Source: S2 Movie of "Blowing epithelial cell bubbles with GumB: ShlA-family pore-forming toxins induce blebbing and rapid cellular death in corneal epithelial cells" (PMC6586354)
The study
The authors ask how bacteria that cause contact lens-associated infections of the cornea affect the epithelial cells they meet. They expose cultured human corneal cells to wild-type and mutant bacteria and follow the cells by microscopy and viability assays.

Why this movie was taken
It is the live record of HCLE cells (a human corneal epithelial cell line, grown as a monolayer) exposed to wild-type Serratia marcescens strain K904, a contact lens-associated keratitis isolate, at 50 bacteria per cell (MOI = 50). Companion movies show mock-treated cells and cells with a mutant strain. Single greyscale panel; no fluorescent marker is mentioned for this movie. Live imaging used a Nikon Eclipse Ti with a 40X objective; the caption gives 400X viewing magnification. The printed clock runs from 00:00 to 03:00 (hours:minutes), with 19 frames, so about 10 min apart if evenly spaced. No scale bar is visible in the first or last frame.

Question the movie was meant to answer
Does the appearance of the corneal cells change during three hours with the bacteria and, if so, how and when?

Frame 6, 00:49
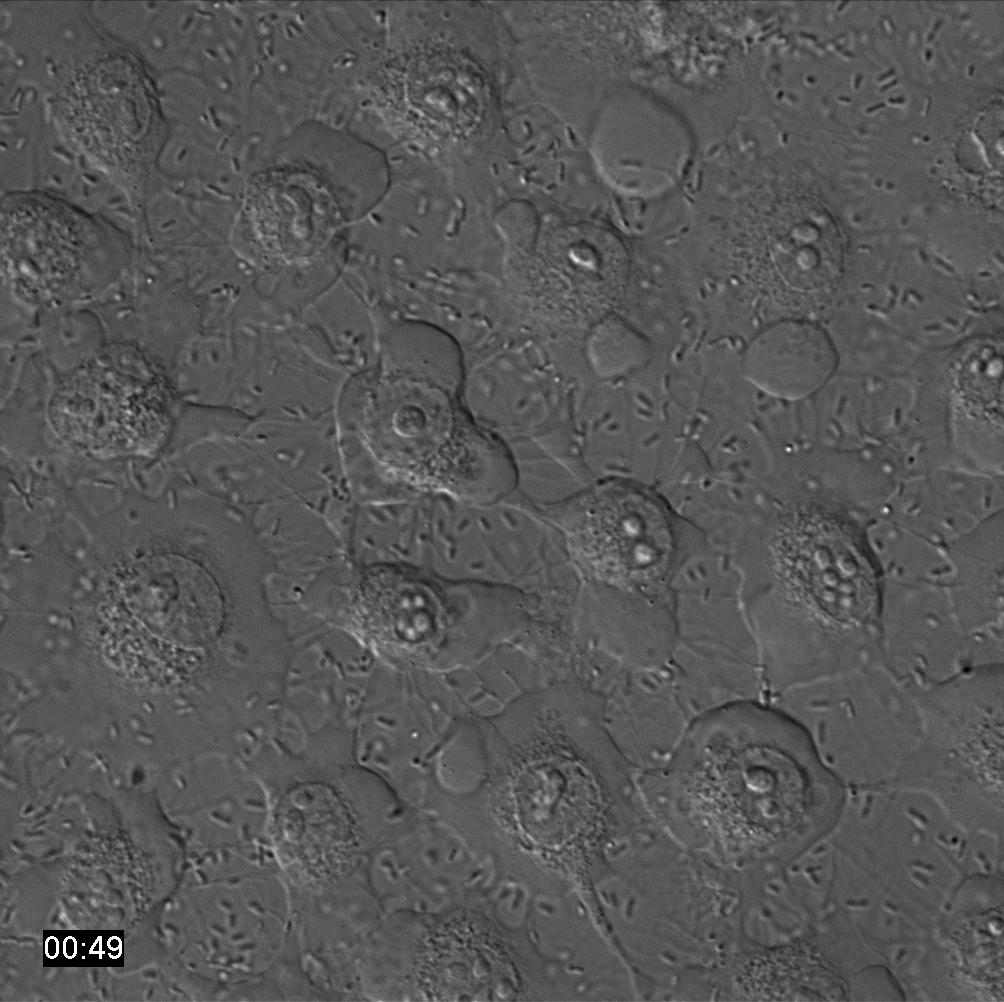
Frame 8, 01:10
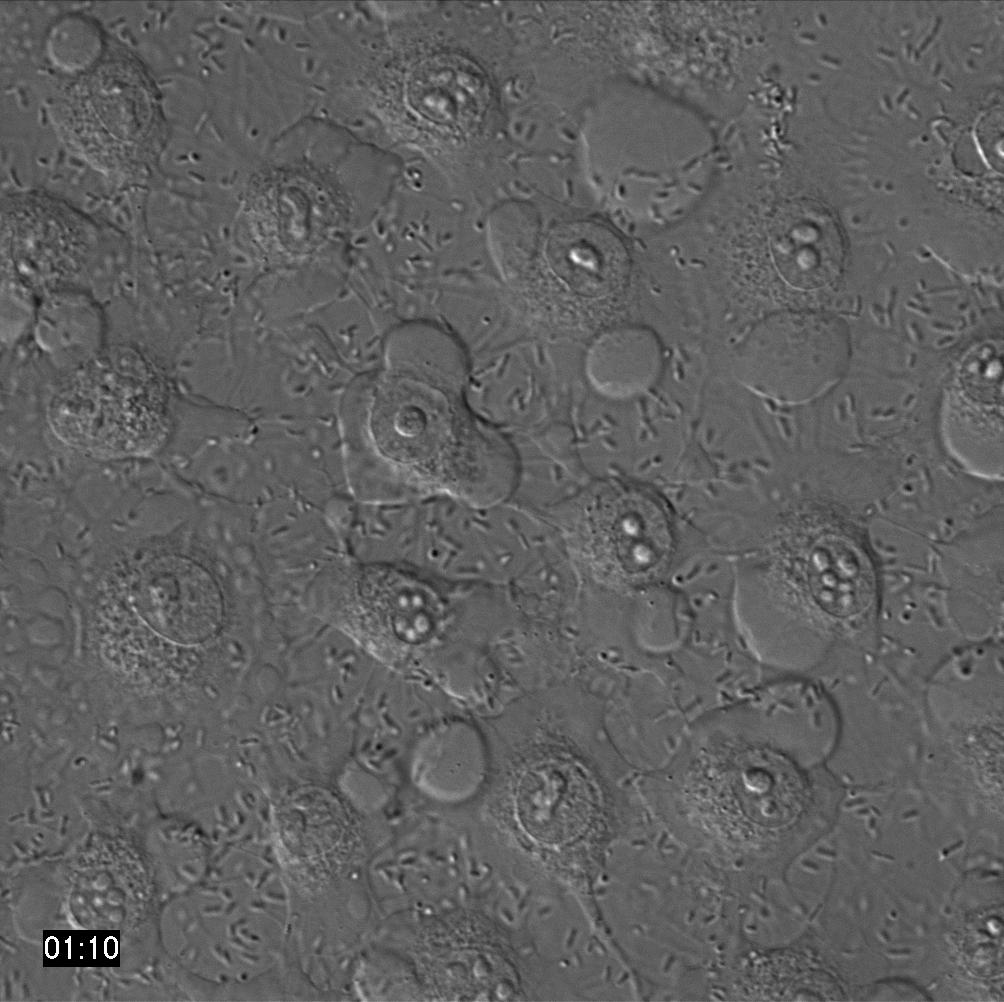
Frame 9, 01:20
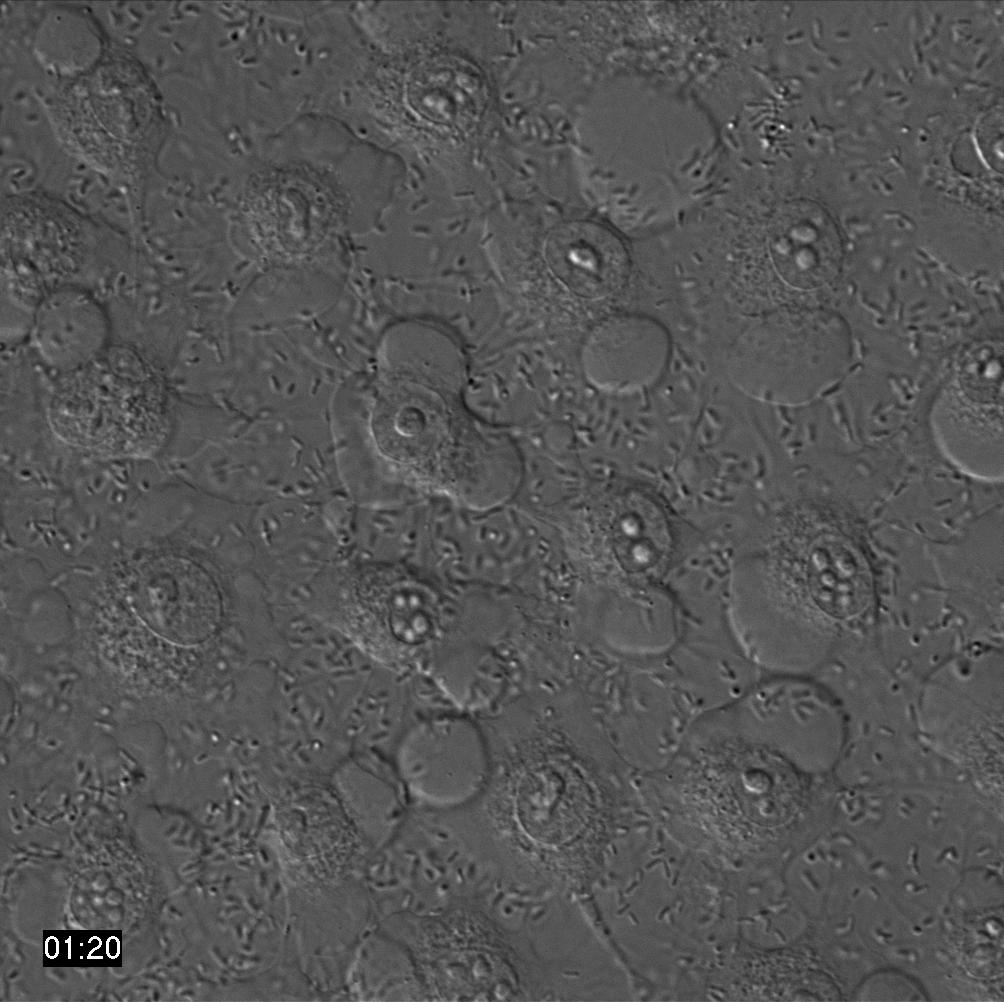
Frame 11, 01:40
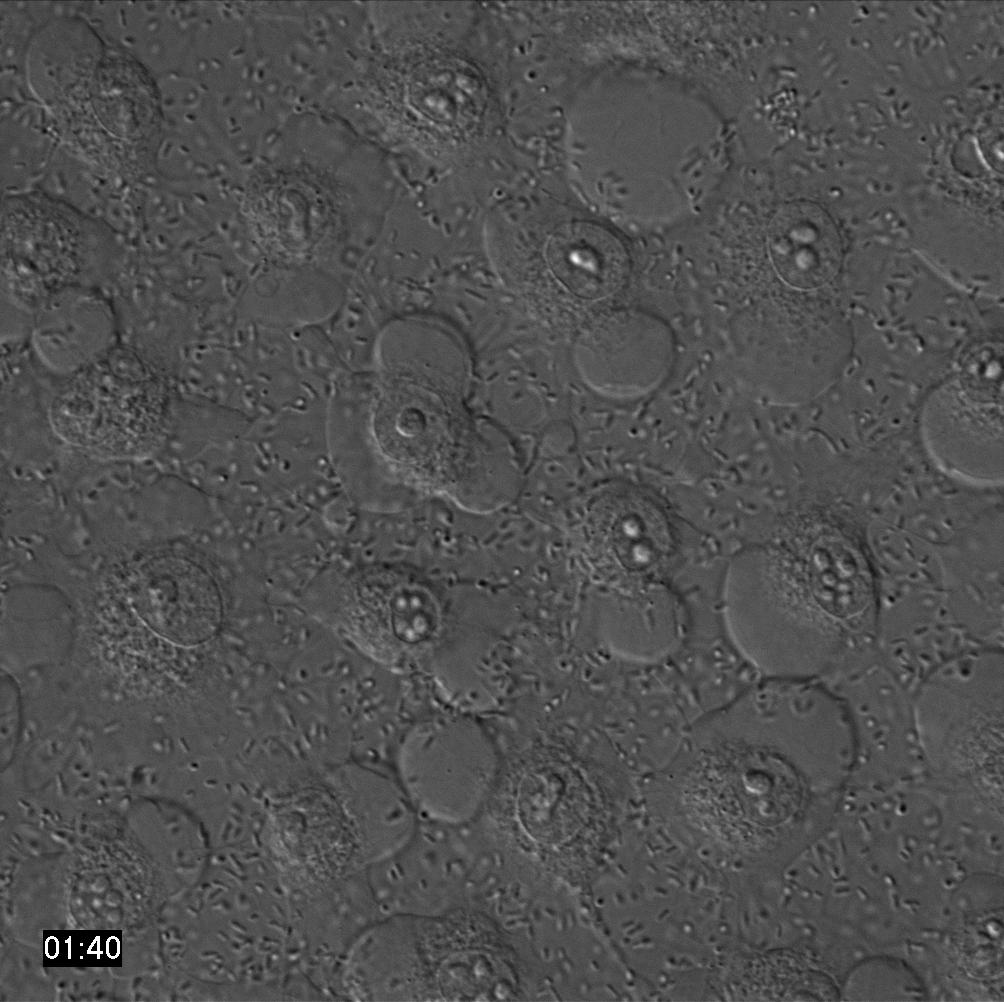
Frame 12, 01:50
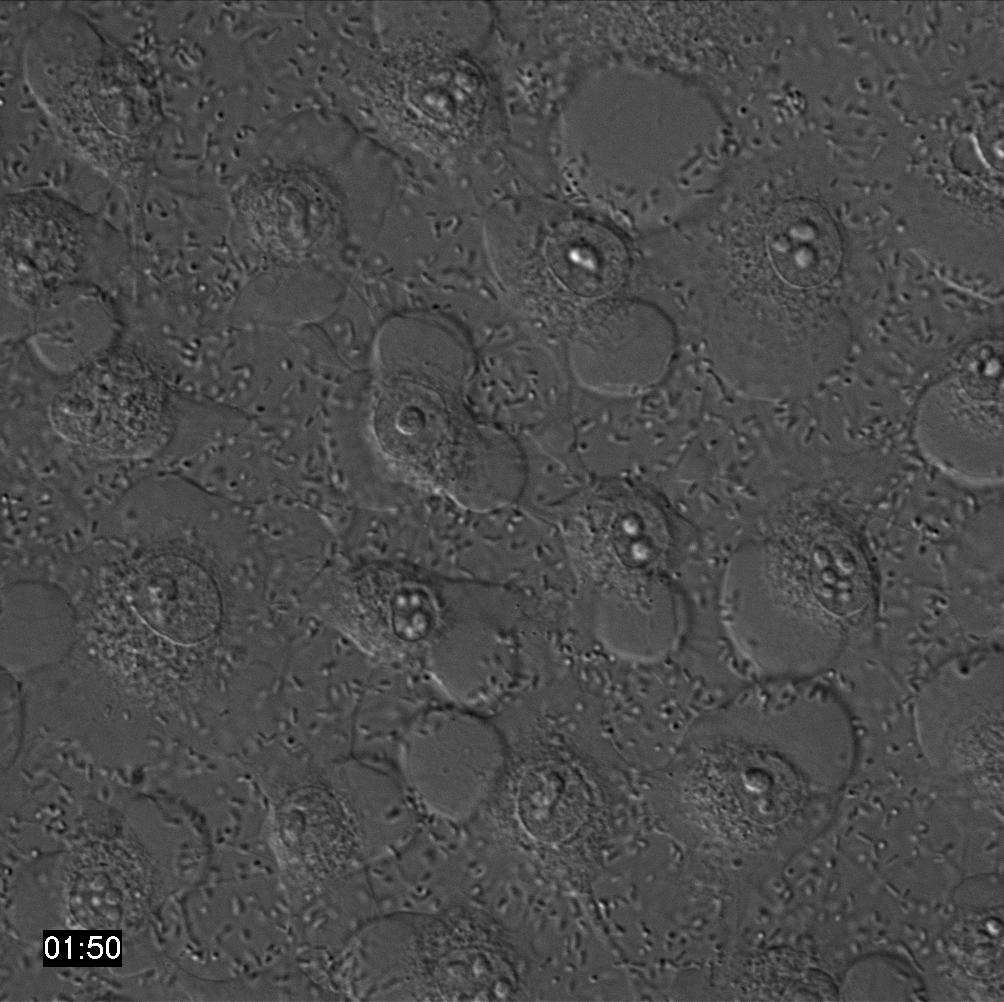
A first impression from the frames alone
The old body boundary persists inside the rounded cell, as if the membrane peeled away from an inner core. From 00:49 a curved line separates the granular body and nucleus from the clear upper dome. At 02:50 to 03:00 the outer outline has become a smooth broad oval, yet part of that arc is still visible above the nucleus and the granules remain mostly below it. This cell therefore does not simply mix its contents as the cells with bright nucleoli appear to do. An inference is that the membrane lifted off around much of the cell while a cortical or filament cage stayed in place. If so, late rounding has two routes: cortex breakdown with mixing, and wholesale detachment with the core retained. This qualifies note 11.

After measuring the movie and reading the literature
The inner arc is probably the nuclear edge
In one corneal cell ballooning under bacterial attack, the curved line that looked like its old body boundary left inside is most likely the outline of its nucleus, with a rim of granules that stays put while clear membrane swellings grow around it.

What cannot be tested comes first: the movie has no nuclear dye, cytoskeletal label or optical sections, and the claim concerns one cell. The question is whether a curved line inside it is its former body boundary, left behind as the membrane peeled away.

The line is real. A thin arc runs above the nucleolus from about 49 min and is still visible at three hours, when the outline is a broad oval. Drift is small.

It behaves as the edge of the nucleus. A closed path around the nucleolus is stronger than at all but one or two of 192 other centres in the field. Its upper edge moves inward from 40.5 to 36 px and its lower-left edge from 43.5 to 39.5 px, while the dome above expands from 100 to 119 px. A granule-lined border at similar radius was there before the dome. Similar rings surround nucleoli in seven other cells picked from all three movies. One measurement went against me: counting directions with an edge did not separate the ring from background, so full closure is not shown; granules blur the lower right.

Part of the first description survives. A granule limit near 60 px hardly moves, and a moved spot in the dome stays smooth (0.28, then 0.22), although a fixed spot rose to 0.41 at frame 18 as bacteria crossed. Cells differ: of six sampled, three kept a clear dome and three gained texture. All three that gained have bright nucleoli, as the first reader proposed, but the right-hand cell with bright nucleoli stayed clear, and only one cell is grey. Bacteria and rims enter these hand-placed spots. Mixing may vary; a rule based on nucleoli is untested.

The late oval forms mainly as the right-hand notch fills between 2:10 and 2:40. The old notch outline gives an edge at its former position at 2:40, little at 2:50 and none at 3:00, where a new curve lies about 9 px away. It is not shown to persist.

The source paper reports that blebs grow and retract as cells round up, and Figs 1-3, 6, 7 and S1-S2 show clear domes beside granular bodies. It does not discuss the arc where I looked. ExoU-induced rounding and blebbing and ShlA-driven retraction are known. The finding is most likely a misread nuclear outline (about 0.87); a hidden cage holding the granules remains possible but unseen.

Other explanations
1. Actin cortex or keratin cage left by a peeled membrane. For: granule limit near 60 px hardly moves while the dome grows. Against: the named arc shrinks together with the opposite side of a ring around the nucleolus. A marker test cannot be run. 0.07 for the arc; a separate, unseen cage holding granules is possible but untested.
2. Edge of an overlying lobe. For: overlapping domes and an extra line in the dome, frames 9-14. Against: the arc moves inward while the dome moves outward. 0.03.
3. Old right-hand notch outline persisting at frames 17-19. For: a curve nearby at frame 19, and an edge at zero offset in frame 17 (0.34 against 0.25). Against: weak at frame 18 (0.25 against 0.23), absent at frame 19 (0.09 against 0.17), curve displaced 9 px. 0.1.
4. Focus or display artefact. Against: persistence over 14 frames with little drift. 0.02.
5. Two rounding routes, mixing or core retained. For: of 6 cells sampled, 3 kept a clear dome (central 0.28 to 0.22, lower-right 0.23 to 0.23, right 0.24 to 0.29) and 3 gained texture (0.30 to 0.55, 0.33 to 0.43, 0.22 to 0.37). All 3 that gained have bright nucleoli, as the first reader suggested. Against: the right cell has bright nucleoli and stayed clear; only one cell is grey; spots are hand-placed with bacteria and rims entering. Varied mixing is open; a rule by nucleolus is untested. 0.2.

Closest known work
PMC6586354 (source, opened in part): same movie; reports bleb growth and retraction with rounding and shows clear domes beside granular bodies. Left over: only the identity of this arc, which is ordinary anatomy. PMC4111512 (opened, passages): P. aeruginosa ExoU causes rounding, cytoskeletal collapse and later membrane blebbing, with markers; different toxin and order. PMC5584975 (opened, passages): ShlA and ExlA cause calcium influx, cadherin cleavage, retraction and rounding; same toxin, no bleb or arc passage returned. PMC8293990 (opened, passages): swelling and blebbing in pyroptotic astrocytes reduced by cytoskeletal stabilisers; other cell and death route. PMC4255193 (abstract only): membrane-cortex detachment and blebs in stem cells. Nothing is left as new.

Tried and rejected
Sector count as proof of a closed ring: failed, 64% of other centres reach the central value; only edge strength is used. Old notch outline under the final dome: the same score found the notch when visible (frames 11-13), gave an edge at zero offset in frames 16-17, little in 18, none in 19; not supported. My first statement that retention is not special to this cell is narrowed: 3 of 6 sampled cells keep a clear dome, 3 gain texture. Nucleolus template failed in frame 2 and was weak in frame 1, so early radii start at frame 3. Frame 19 arc radius of 42 px in a check departs from the trend (37 px before); the path test gives 36 px for frames 17-19. Dome radius after frame 16 is unreliable because the outline shifts sideways.

